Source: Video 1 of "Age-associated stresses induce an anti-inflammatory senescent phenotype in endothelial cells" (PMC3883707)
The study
The authors expose cultured human endothelial cells to stresses linked to ageing (oxidative stress, disturbed flow, hypoxia) and examine the inflammatory state of individual cells, using neutrophil adhesion and adhesion molecule expression.

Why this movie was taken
It is the baseline for the flow assays. Normal human umbilical vein endothelial cells (HUVECs), grown 3 days in a dish, with no hydrogen peroxide and no TNFα, form the layer. Purified human neutrophils (1 million per ml) are perfused over it in a parallel flow chamber; the methods give 4 dyn/cm² during filming. Single-panel, grey-scale phase contrast, no fluorescent markers. One frame per second for about 1 min (clock at lower left); scale bar 100 µm.

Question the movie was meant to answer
How do neutrophils carried by flow interact, if at all, with an unstimulated endothelial layer?

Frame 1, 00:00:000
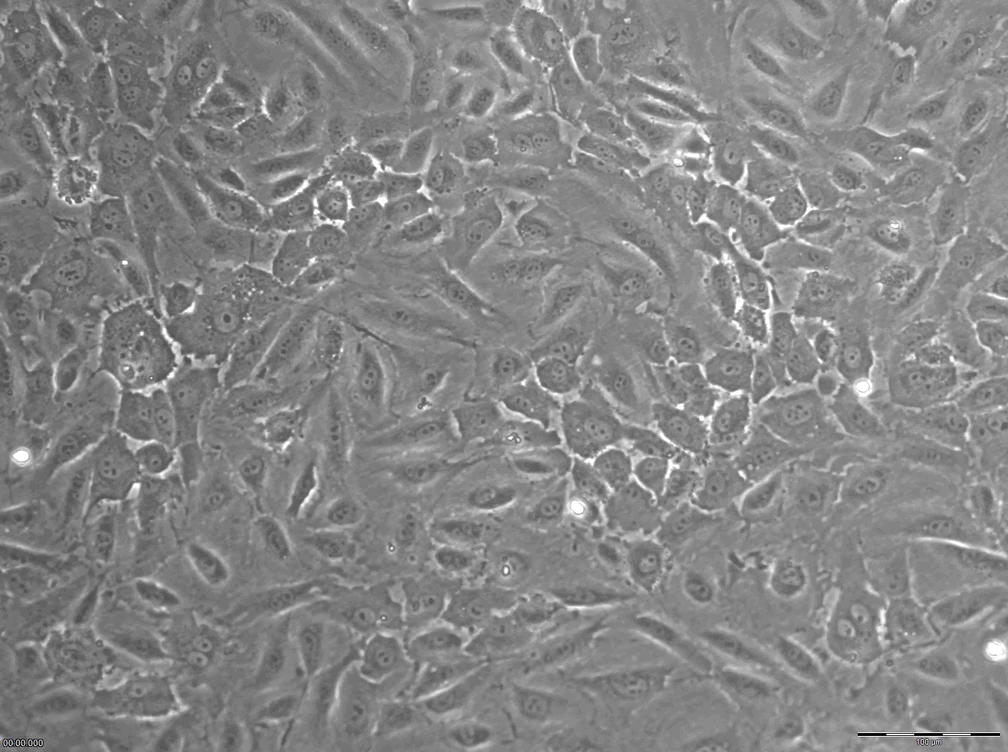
Endothelial cells line blood vessels and decide whether passing leukocytes can stop. In inflamed vessels, known from other work, they display E- and P-selectin, whose brief bonds slow neutrophils into rolling. Chemokines then activate neutrophil β2 integrins, which hold firmly to endothelial ICAM-1. Resting endothelium displays little E-selectin and keeps P-selectin stored in Weibel-Palade bodies, so most neutrophils should be carried past. This baseline asks how far that holds when neutrophils are perfused over untreated HUVECs.

The HUVECs form a nearly continuous layer of flattened cells, their nuclei and nucleoli clearly visible. Polygonal cells mix with spindle-shaped ones pointing in various directions, as expected of cells grown without flow, since alignment takes hours of shear. The layer is not uniform: some cells have raised or partly retracted borders, and one very large cell is full of vacuoles and granules, possibly a stressed or senescent cell. Individual cells might therefore differ in adhesiveness even without stimulation.

Only about four compact, strongly refractile cells, each roughly 10–15 µm across, lie over the layer. They are probably neutrophils, still rounded rather than spread and crawling. One frame cannot tell whether they are drifting, rolling or held; their displacement over the next seconds will.

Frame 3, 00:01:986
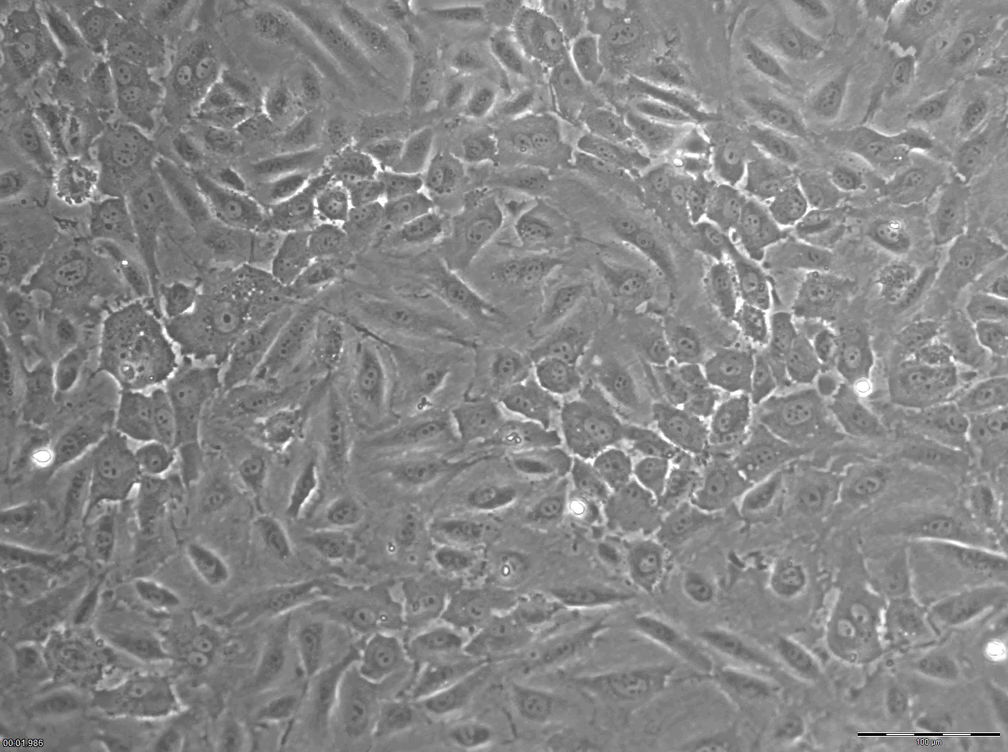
One neutrophil is now rolling on the unstimulated endothelium, three other probable neutrophils are held in place, and free cells are swept past without stopping. The free cells appear as faint straight streaks, up to hundreds of micrometres long, blurred by fast flow during a single exposure. All lie parallel to the roller's path, so flow is running and the roller starts near the upstream edge. It advances about 15 µm in 2 s over the HUVEC layer, in two similar steps of about 7–8 µm. At the stated 4 dyn/cm², a free cell skimming the wall should travel on the order of a millimetre per second, so something is braking this one more than a hundredfold. The likely brake is short-lived selectin bonds to neutrophil PSGL-1 and other ligands, forming at the front as those behind break. Its slightly pointed rear fits a trailing tether, but halo could exaggerate that.

So some HUVECs probably display a little selectin even untreated, though most passing cells are not slowed. The held cells remain rounded and may be integrin-bound, though 2 s cannot exclude a pause. The endothelial layer itself shows no visible change.

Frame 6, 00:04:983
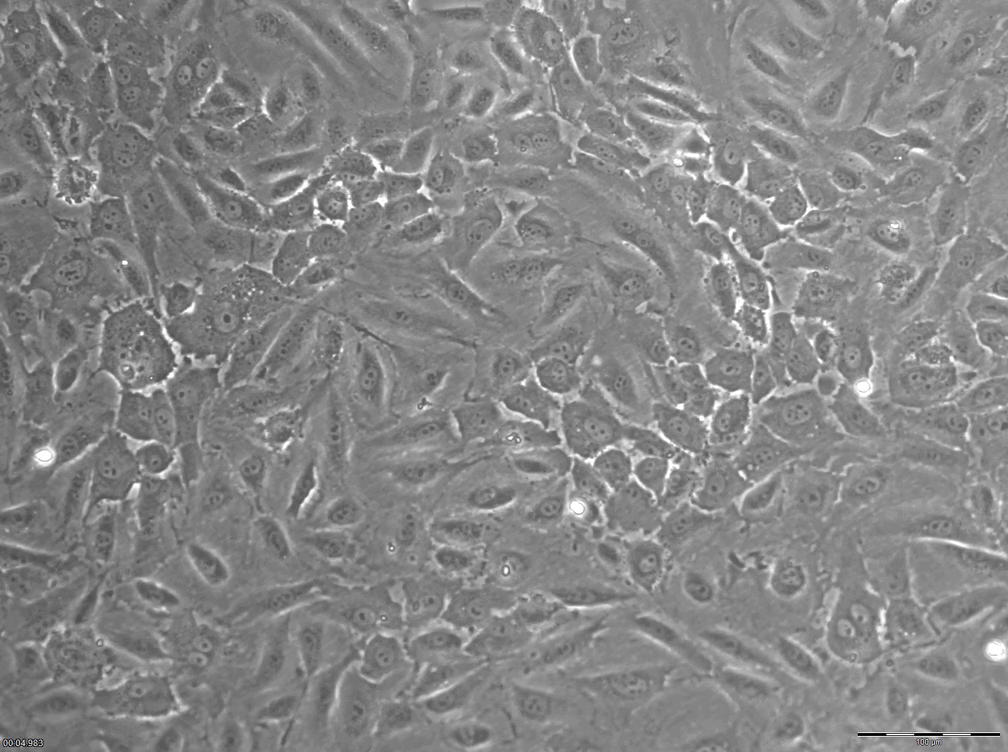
The rolling neutrophil has almost stopped: it creeps only about 1.5 µm further in 3 s, most of that in the first second, after covering about 15 µm in the previous 2 s. It now sits on the HUVEC layer close to an endothelial nucleus and cell border. Free cells still streak past in each of these seconds, so flow has not failed, and a modest drop in shear would not explain so sharp a slowdown. Stronger or more numerous bonds are therefore the likelier brake. Rolling neutrophils are known to pause on clusters of selectin bonds or to slow further as β2 integrins begin to engage ICAM-1. The cell is still compact with a slightly pointed upstream end, so this is probably a pause rather than settled adhesion.

The other three have now held position for 5 s, making firm attachment more likely, yet none visibly spreads. No passing cell is caught. The endothelium is unchanged.

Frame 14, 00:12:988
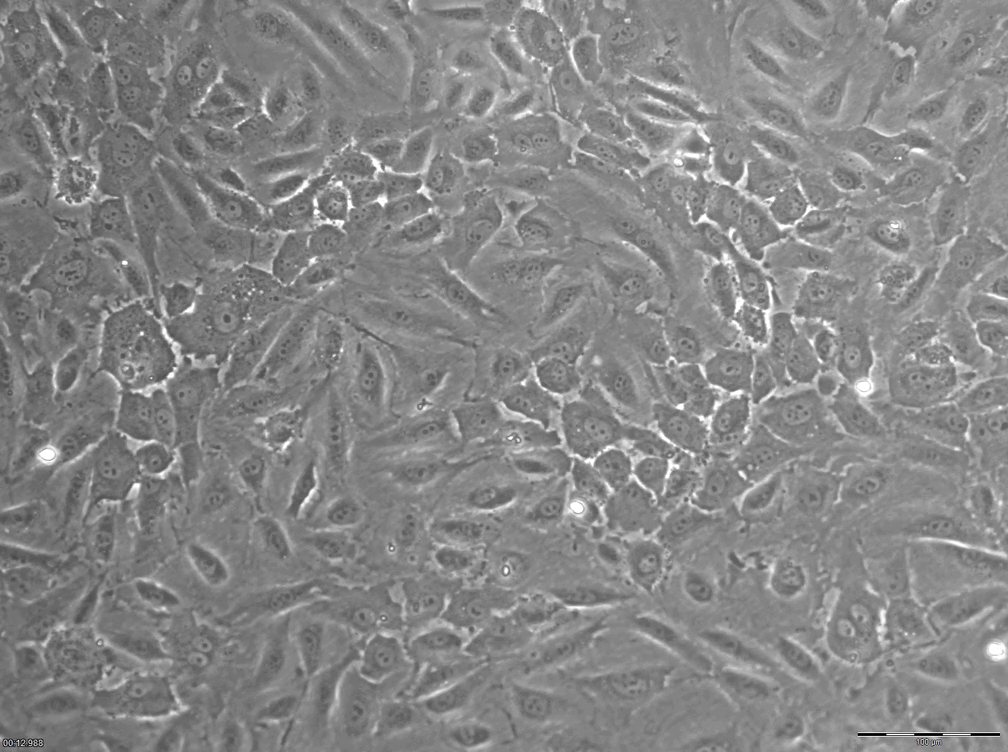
The slowed neutrophil stays captured on the endothelium, moving only 2–3 µm in the same direction over 8 s. The movement is uneven: it slips about 1 µm in the second around 7 s, then settles by about 9 s to a creep of roughly 0.1 µm/s or less, against 7–8 µm/s when it was rolling. It neither detaches nor resumes rolling, so my earlier reading of a brief pause now looks less likely than near-arrest. Free cells keep streaking past, so its bonds now bear almost all the drag. The slip fits the loss of one load-bearing bond or tether, followed by a catch on the remaining bonds. Partly activated β2 integrins binding the low ICAM-1 known on resting HUVECs could add to selectin bonds. Active crawling is unlikely, because the cell stays compact and bright, with no flattened leading edge.

The other three probable neutrophils hold their positions for 13 s without visible spreading, which favours firm adhesion over pausing. No further neutrophil is seen being captured, and no gap opens between HUVECs, so captures remain rare on this unstimulated layer.

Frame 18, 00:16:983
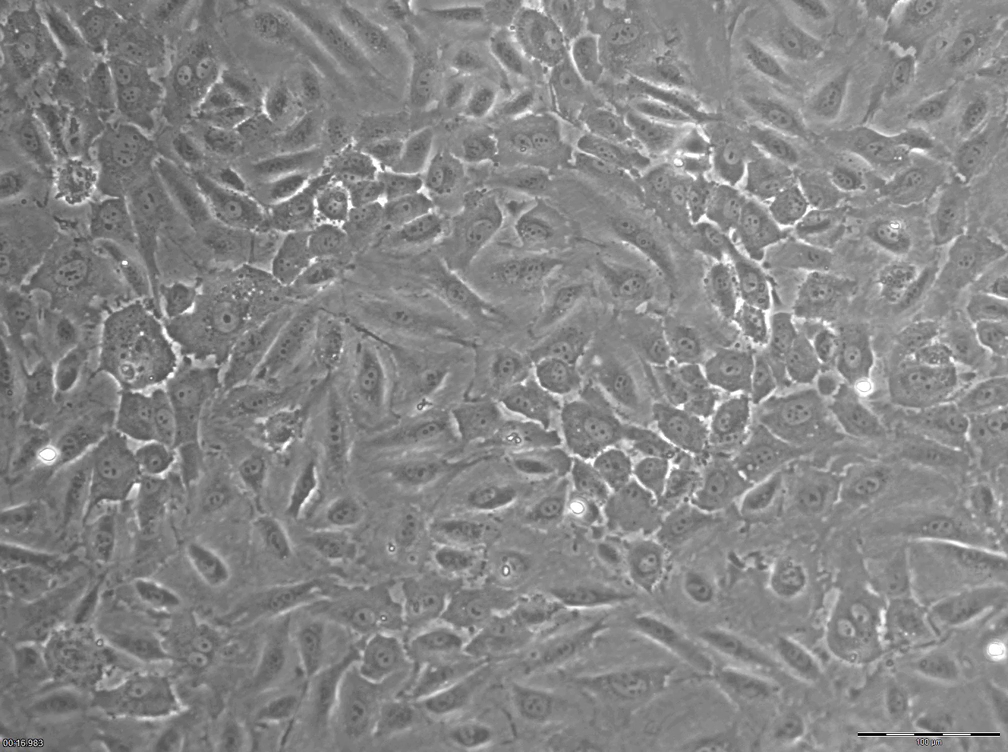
The captured neutrophil is now close to arrest on the endothelium. It advances no more than about 0.4 µm beside the same HUVEC nucleus in 4 s, continuing the creep of about 0.1 µm/s or less that followed its last slip. Free cells still streak over the layer, so a stopped flow cannot explain the halt: its bonds balance nearly all the drag. Selectin bonds alone normally turn over too quickly to hold a cell still for long, so β2 integrin binding to basal ICAM-1 is a growing possibility.

It stays compact, with a slightly pointed upstream end and no spread edge, so adhesion has not visibly progressed to crawling. The other three probable neutrophils remain attached after 17 s and no new cell is captured. The endothelium is not wholly static: one granular, strongly refractile HUVEC, probably stressed, grows a small dark bud at its rim over these seconds, while no gap opens in the layer.

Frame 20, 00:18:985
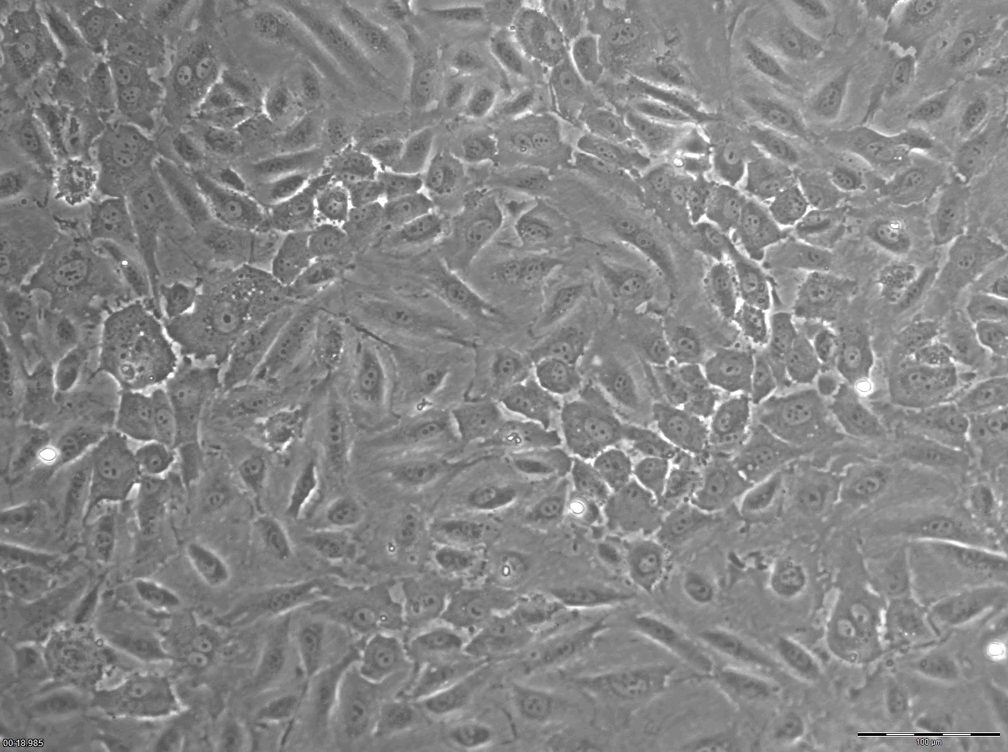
The captured neutrophil stays nearly arrested beside the same HUVEC nucleus for another 2 s, shifting only about 0.1 µm. It has now moved no faster than about 0.2 µm/s since about 9 s, a near-halt of roughly 10 s. That is longer than the fraction of a second to a few seconds for which single selectin bonds are known to last, and free cells still streak past, so many bonds must be sharing the load or β2 integrins are contributing. This interval cannot tell which.

The neutrophil is still compact and pointed at its upstream end, so it has not visibly begun the spreading that often follows integrin-mediated arrest. That usually takes tens of seconds to minutes, so its absence does not argue against integrin binding. The other three probable neutrophils also hold, no further cell is captured, and no gap opens in the HUVEC layer.

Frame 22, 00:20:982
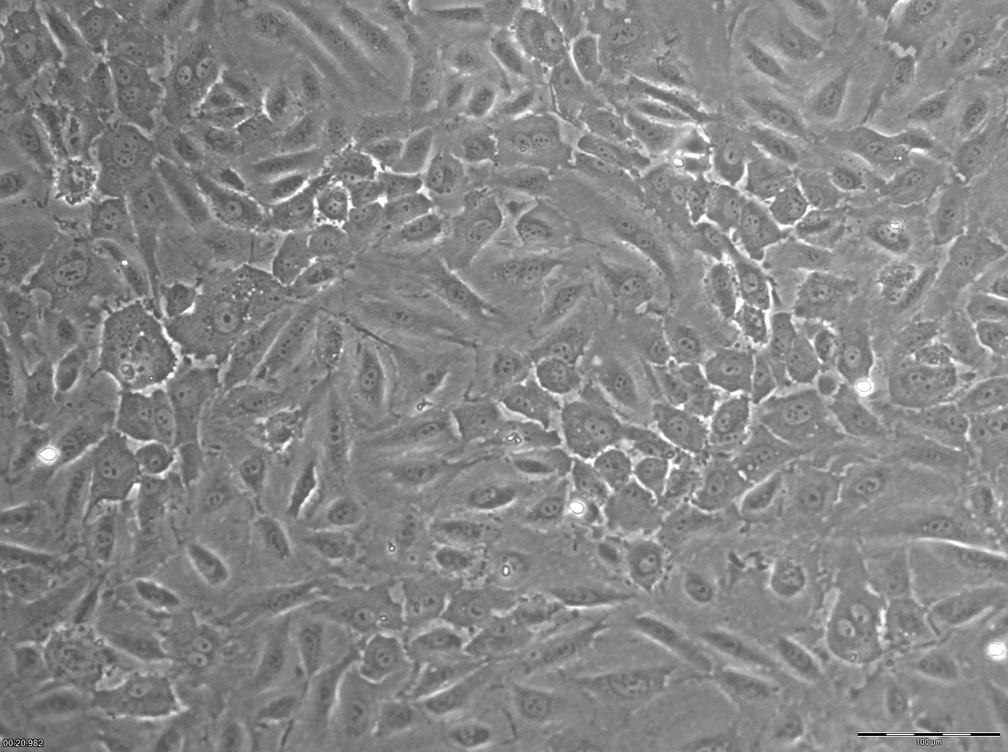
The neutrophil remains nearly arrested on the same endothelial cell, inching forward no more than about 0.2 µm in these 2 s, so its near-halt has now lasted about 12 s. It neither slips downstream nor resumes rolling, which makes a brief selectin-mediated pause less likely and, with flow still running, favours a shared load on many bonds, probably with some β2 integrin support. It keeps its compact body and pointed upstream end, consistent with a cell still pulled against a rear attachment, but it shows no spreading or crawling.

The other three probable neutrophils also hold. All four were already present at the start, so in 21 s no newcomer has been seen to attach, although free cells streak across the layer in frame after frame. That fits a largely non-adhesive resting endothelium with occasional permissive sites. No gap opens between HUVECs, including around the large vacuolated cell.

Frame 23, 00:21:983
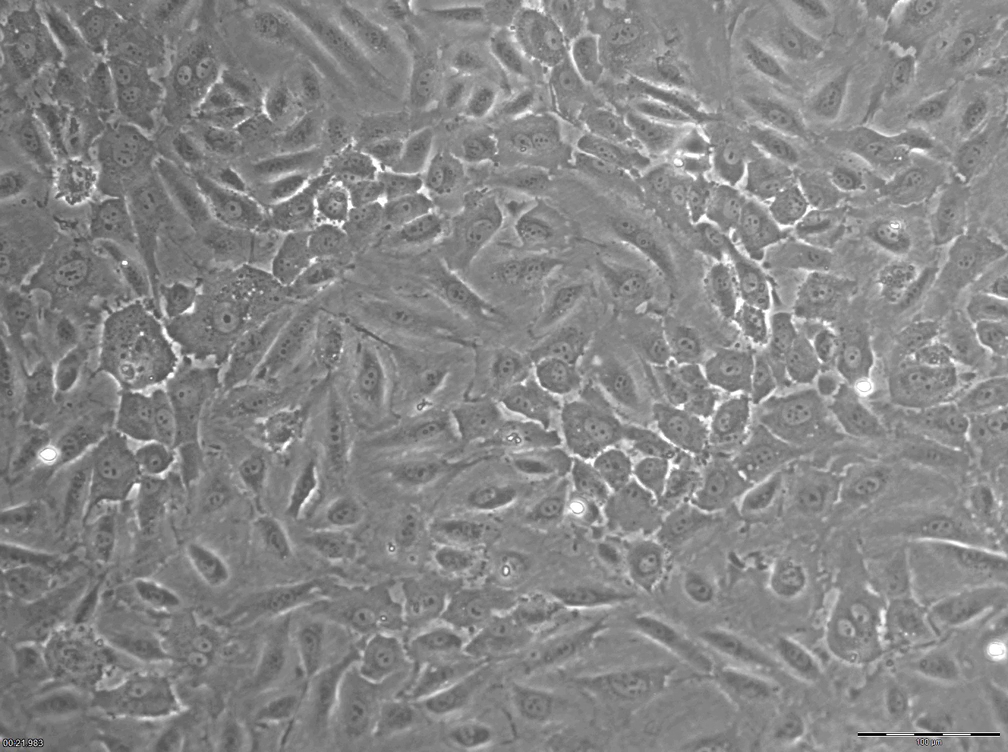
Free neutrophils keep sweeping past this endothelium without being captured, while the four attached cells stay put. At the start of the interval a bright streak, about one cell wide and some 300 µm long, crosses the HUVEC layer downstream of the arrested cell, parallel to its earlier rolling path but about 30 µm to one side. One second later it is gone, fainter streaks cross elsewhere, and no new cell is attached. Straight, parallel and cell-wide, these are almost certainly free cells blurred by fast flow during the exposure, though debris could add a few. Flow is therefore still running, which rules out flow failure as the reason the arrested cell stopped.

The arrested neutrophil shifts only about 0.1 µm in this second, about 13 s into its near-halt, so its bonds bear real drag, but selectin and integrin shares remain unresolved. The other three also hold, and no gap opens between HUVECs.

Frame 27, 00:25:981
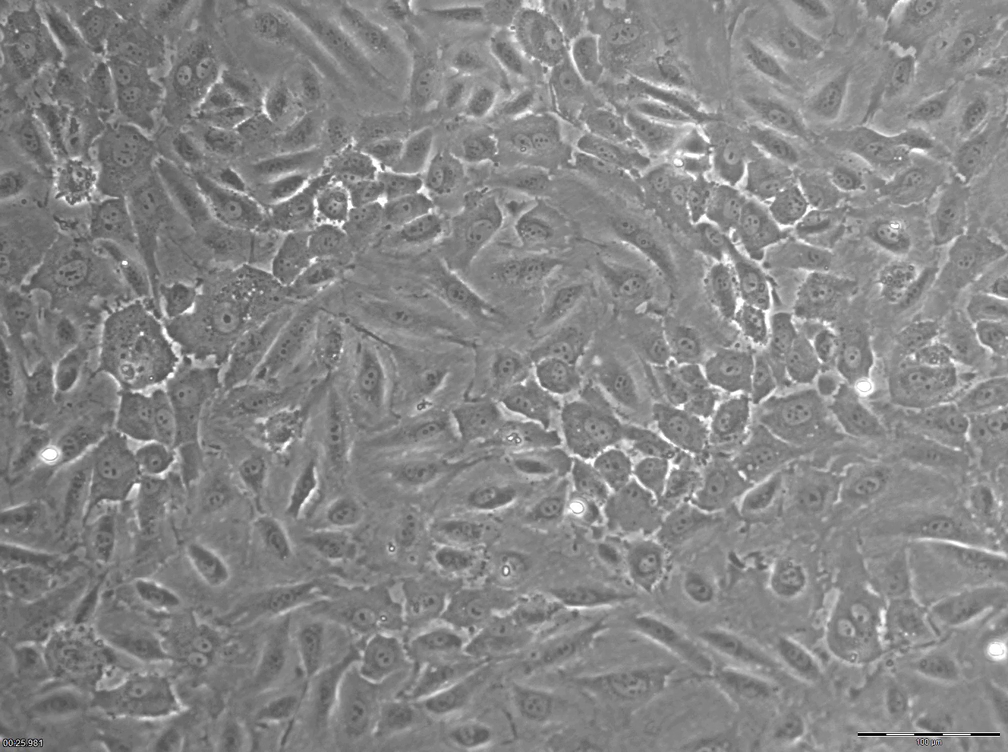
The captured neutrophil begins to yield on its endothelial cell, moving about 1 µm downstream over 4 s, toward the HUVEC nucleus, while the surrounding nuclei stay fixed. The step is small but follows the earlier rolling direction, and its pace, roughly 0.2–0.3 µm/s, is two to three times that of the preceding near-halt. That near-halt of about 13 s was therefore probably not stable arrest.

Free cells still streak past, and under steady drag the likeliest cause is the loss of one or a few rear bonds or the stretching of a tether, with the load passing to the remaining bonds before the cell can roll away. That fits a mixed, marginal attachment on sparse ligands and weakens the case for full β2 integrin locking. Active crawling is less likely, since the cell remains compact without a flattened front. The other three probable neutrophils hold, and no new cell attaches.

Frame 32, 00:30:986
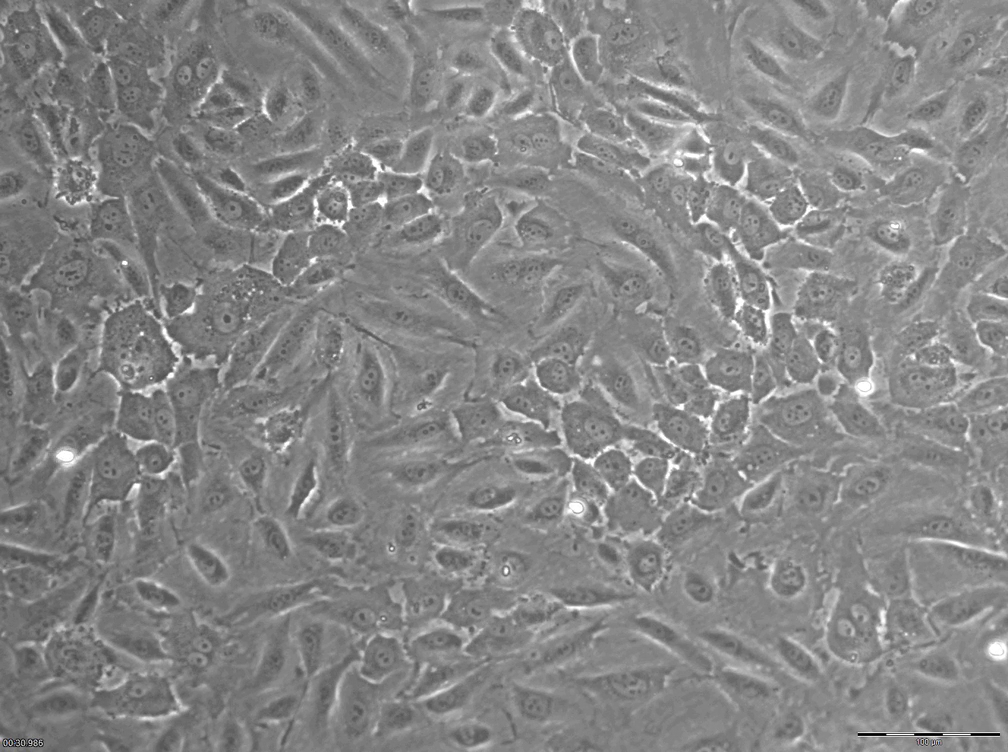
The captured neutrophil has broken free of its long pause and slipped downstream, so its hold on this unstimulated endothelium was reversible. It first creeps about 1 µm per second for 4 s, speeding up as it goes, then jumps roughly 5.5 µm in the last second, approaching its original rolling speed. It ends beside the HUVEC nucleus, against the raised cell border.

Gradual loosening followed by a sudden slip fits bonds failing one after another: each loss loads the remaining bonds more heavily until they give way together. In neutrophils rolling on P-selectin, the break of a single load-bearing tether is known to cause a sudden forward jump [PMC4928115]. New bonds must still brake the cell, because free cells around it are swept across the field. My earlier inference of near-arrest with β2 integrin support now looks too strong; a prolonged selectin-type pause is likelier, though weak integrin binding may have contributed. A surge in flow could also dislodge it. The cell now looks more elongated along its path, from stretching or motion blur.

The other three probable neutrophils hold, so their attachment appears stronger. No gap opens in the endothelium.

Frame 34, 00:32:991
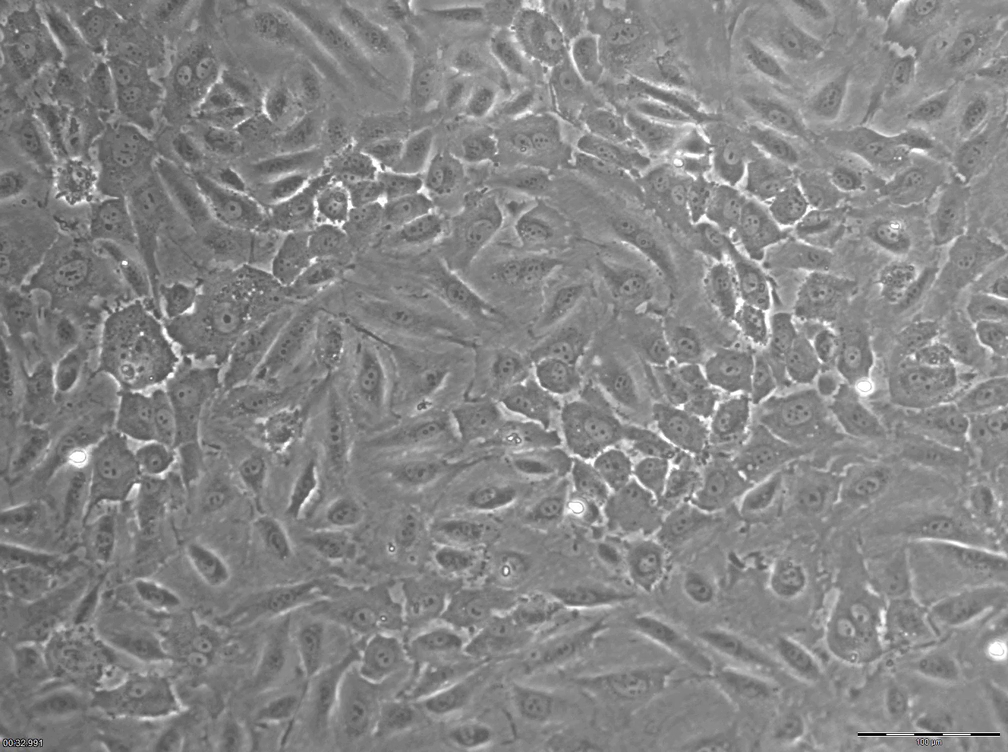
The neutrophil has gone back to rolling on the unstimulated endothelium, but it brakes again as it reaches a cell border. It advances about 6 µm in the first second and only about 3 µm in the next, passing the HUVEC nucleus to rest over the bright, raised junction with the neighbouring cell. The slip that ended its pause was therefore not detachment: new bonds, probably selectin to PSGL-1, kept forming in time to hold it to rolling speed.

The slowdown at the border could reflect more ligand or closer contact there, or simply the raised edge acting as an obstacle; one crossing cannot separate these. As it slows, the cell looks rounder, with a pointed upstream end again, which fits a rear tether, though the bright border beneath blurs its outline.

The other three probable neutrophils do not move, so a general surge in flow has not dislodged them. No new cell attaches, and the HUVEC layer is unchanged.

